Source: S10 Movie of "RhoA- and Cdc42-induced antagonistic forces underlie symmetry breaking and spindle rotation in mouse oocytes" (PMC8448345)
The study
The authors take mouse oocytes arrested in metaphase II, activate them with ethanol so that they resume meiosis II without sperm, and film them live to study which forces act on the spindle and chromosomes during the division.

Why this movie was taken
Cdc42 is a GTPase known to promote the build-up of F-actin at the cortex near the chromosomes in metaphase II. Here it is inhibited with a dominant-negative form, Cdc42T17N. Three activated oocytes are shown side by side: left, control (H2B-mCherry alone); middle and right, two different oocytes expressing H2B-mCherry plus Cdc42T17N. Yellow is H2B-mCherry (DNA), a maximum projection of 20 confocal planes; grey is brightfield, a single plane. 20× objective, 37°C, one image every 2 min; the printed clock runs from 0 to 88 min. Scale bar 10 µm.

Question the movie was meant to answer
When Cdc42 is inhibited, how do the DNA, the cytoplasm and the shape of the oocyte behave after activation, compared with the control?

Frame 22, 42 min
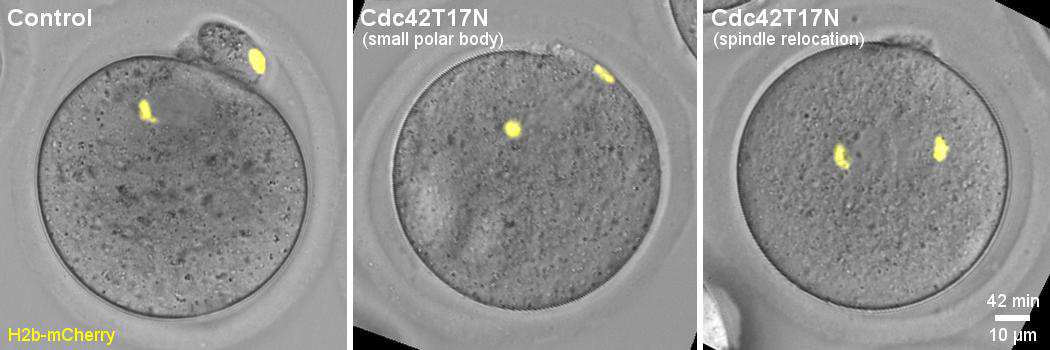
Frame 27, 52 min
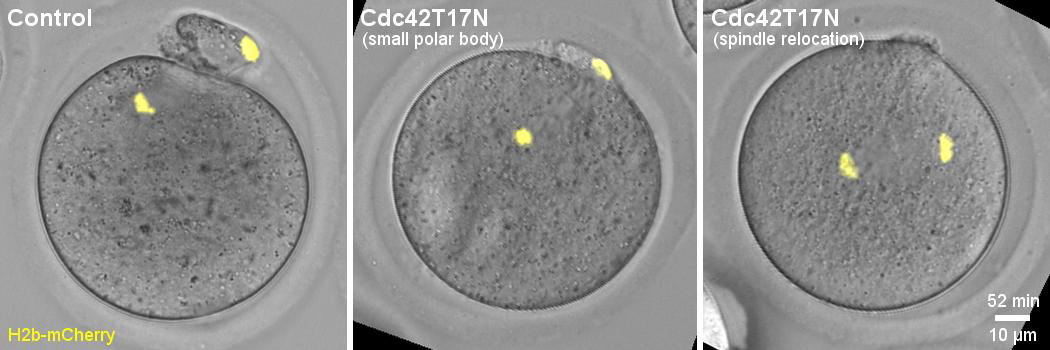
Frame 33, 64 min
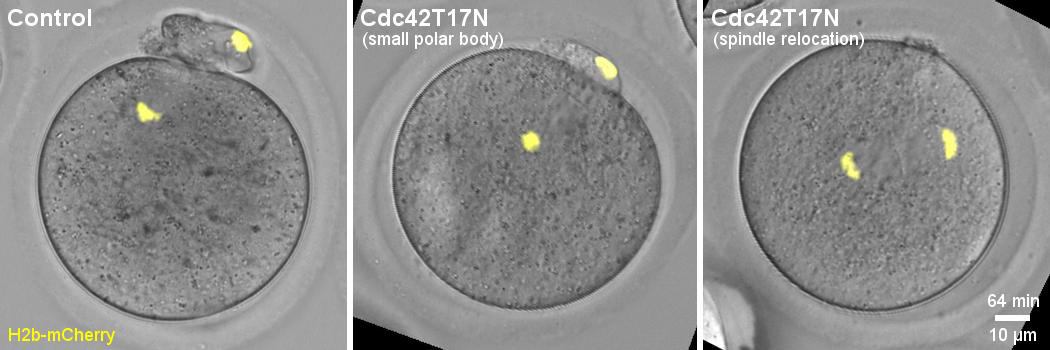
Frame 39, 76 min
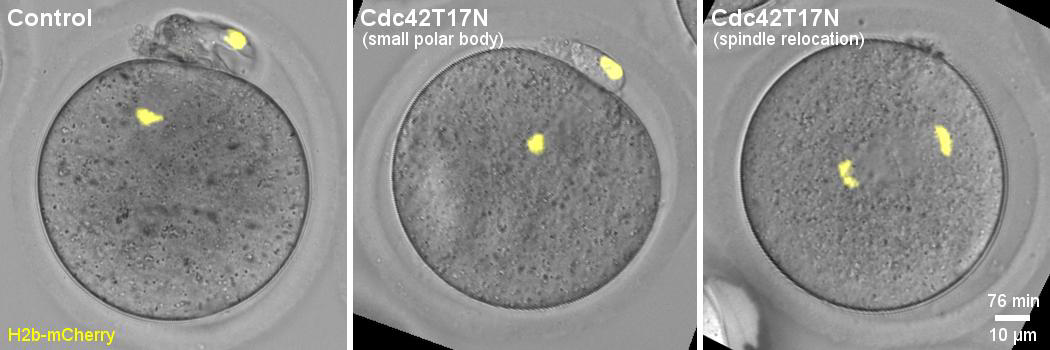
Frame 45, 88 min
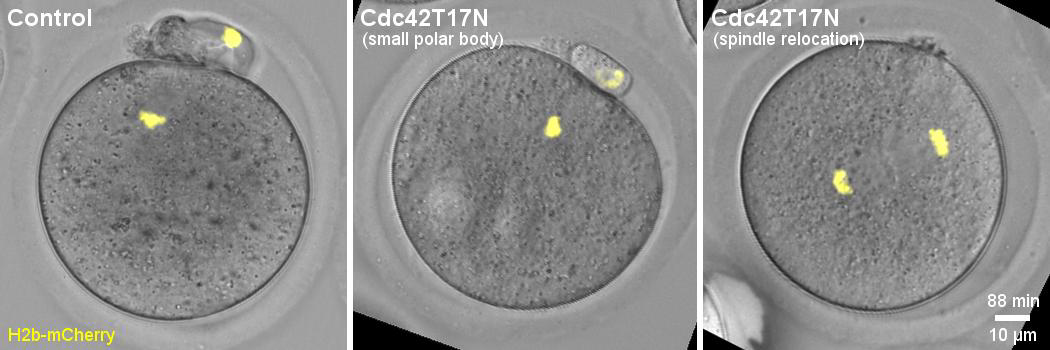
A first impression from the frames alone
The inner set accelerates 6-7 µm toward the polar body, against the local granule drift. Seen: spacing stays near 30 µm until about 80 min, then falls to about 21-22 µm by 88 min. The inner mass moves faster in the last 4 min than in the 4 min before, and looks tapered, while nearby granules drift the other way. The background does not explain late re-approach of separated sets. Inference: the midzone spacer shortens or fails, and a remaining bridge, microtubules or cortical attraction pull the set outward. Out-of-plane tilt could shorten the projected distance but would not readily explain movement relative to the egg contour.

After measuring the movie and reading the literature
Egg chromosomes spring back toward the polar body
In one Cdc42-inhibited mouse egg, the chromosomes kept in the egg moved about 6 µm back toward the discarded set in the last 8 minutes of the film, against the drift of the cytoplasm around them; why they did so is untested.

What could not be tested comes first. The stack is not available, so spacing is a projection. This egg has no tubulin or actin label, the film stops mid-event, and no second small-polar-body egg was available. The movement is confirmed; its cause is not.

In 1 of 9 oocytes tracked, the middle Cdc42T17N egg, the two chromatid sets stayed about 30 µm apart until 78 min and then closed to 22.3 µm by 88 min. Between 80 and 88 min the retained set itself moved 5.9 µm, peaking near 0.95 µm/min. About 1.3 µm of the loss is the outer centroid shifting as the polar-body DNA swelled, hollowed and dimmed. Closing speed peaked at 84-86 min.

The cytoplasm did not carry it. Granules on both flanks drifted inward at 0.3-0.4 µm/min, as they had for over 20 min; material behind went inward too, and material ahead was nearly still. Surrounding patches were mostly stable.

None of the eight other oocytes shows this fast drop, though one (S8) ends too early. The other two eggs of this movie lose at most 1.1 µm in 8 min, against 7.1 µm. One normal S6 egg re-approaches slowly, 6.3 µm over about 40 min. A Y-27632 egg loses 2.2 µm in 8 min and recovers. Some late shortening is therefore ordinary; the speed is what stands out.

I prefer loss or shortening of the telophase spindle remnant with a residual pull, at about 50%. The path follows the spindle axis, a published study shows the remnant holding the female pronucleus off the surface, and Cdc42T17N is reported to harm the central spindle. Against it, the labelled control spindle in S2 still spans the sets at 88 min, losing a spacer does not supply an outward pull, and nothing ahead of the DNA clearly moves with it. Coincidence with polar-body hollowing is weak: a dark spot is visible there at 58 min, and the inner set stays condensed.

Cortical attraction, shown in the paper for nocodazole-detached sets, remains possible, as does tilt, which from a flat start would need about 21 µm of Z travel.

The paper's Fig 6B shows this egg only to 80 min. S5E's small-polar-body mean seems to rise later, compatible but not specific. What is new is one fast case without a microtubule drug.

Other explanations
1. Cortical attraction after detachment from the spindle (about 23%). For: nocodazole-detached inner sets go back to the cortical protrusion (Fig 5A-C); the authors regard small-polar-body eggs as incompletely inhibited; cortex under the polar body lies on the same line. Against: Cdc42 is inhibited, flanking granules move inward rather than with the DNA, and the path does not take the shortest way to the cortex. 2. Out-of-plane tilt at constant length (about 18%). For: spacing is projected and S5 shows how viewing angle alters it; not testable without the stack. Against: from a flat start it needs about 21 µm of Z travel in 8 min and brightfield shows no roll; a spindle already tilted needs less. 3. Bulk flow or ring closure pushing outward (about 4%). Against: flow is inward on both flanks and behind. 4. Whole-egg roll or stage shift (about 3%). Against: stable patches, though the right edge slips steadily. 5. Centroid artefact of polar-body decondensation (about 2% for the whole; real for about 1.3 µm).

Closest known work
Nearest: PMC8448345 (source, opened), nocodazole-detached inner set returns to the cortical protrusion. Same: a late outward move of the retained set. Differs: drug-induced, Cdc42 active, local flow goes with it. PMC7864974 (opened, passages): spindle remnant holds the female pronucleus off the surface and partial depolymerisation brings it nearer. Same: remnant as spacer. Differs: drug, zygotes, and the movement followed is inward. PMC3690527 (opened, passages): Cdc42T17N gives central-spindle defects and failed second polar body protrusion; no re-approach in the passages read. PMC3179692 (opened, passages): midzone and cap in polar body extrusion; none in the passages read. PMC7341875 and PMC6168559 not opened (listing only), earlier phase. Left as new: one untreated-by-nocodazole egg in which the move is fast and against flanking flow.

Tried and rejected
Circle fit to the egg contour was unstable (radius 134-146 px), so roll was judged from patches. A coarse measurement gave outward motion ahead of the DNA, +0.18 µm/min from 17 patches; a denser one gave about zero, so I do not claim that the spindle body contracts. The a check block sitting on the DNA tracks the overlay and was discarded. S6 spacings in a check used 4 px/µm; the bar gives 4.2, corrected in a check. Some early points in a check (S8, S6) picked up text or noise and were ignored. Brightfield search for a spindle or bridge: nothing decisive. My first report miscounted the comparison oocytes as seven; it is six outside this movie, eight with its two other eggs.

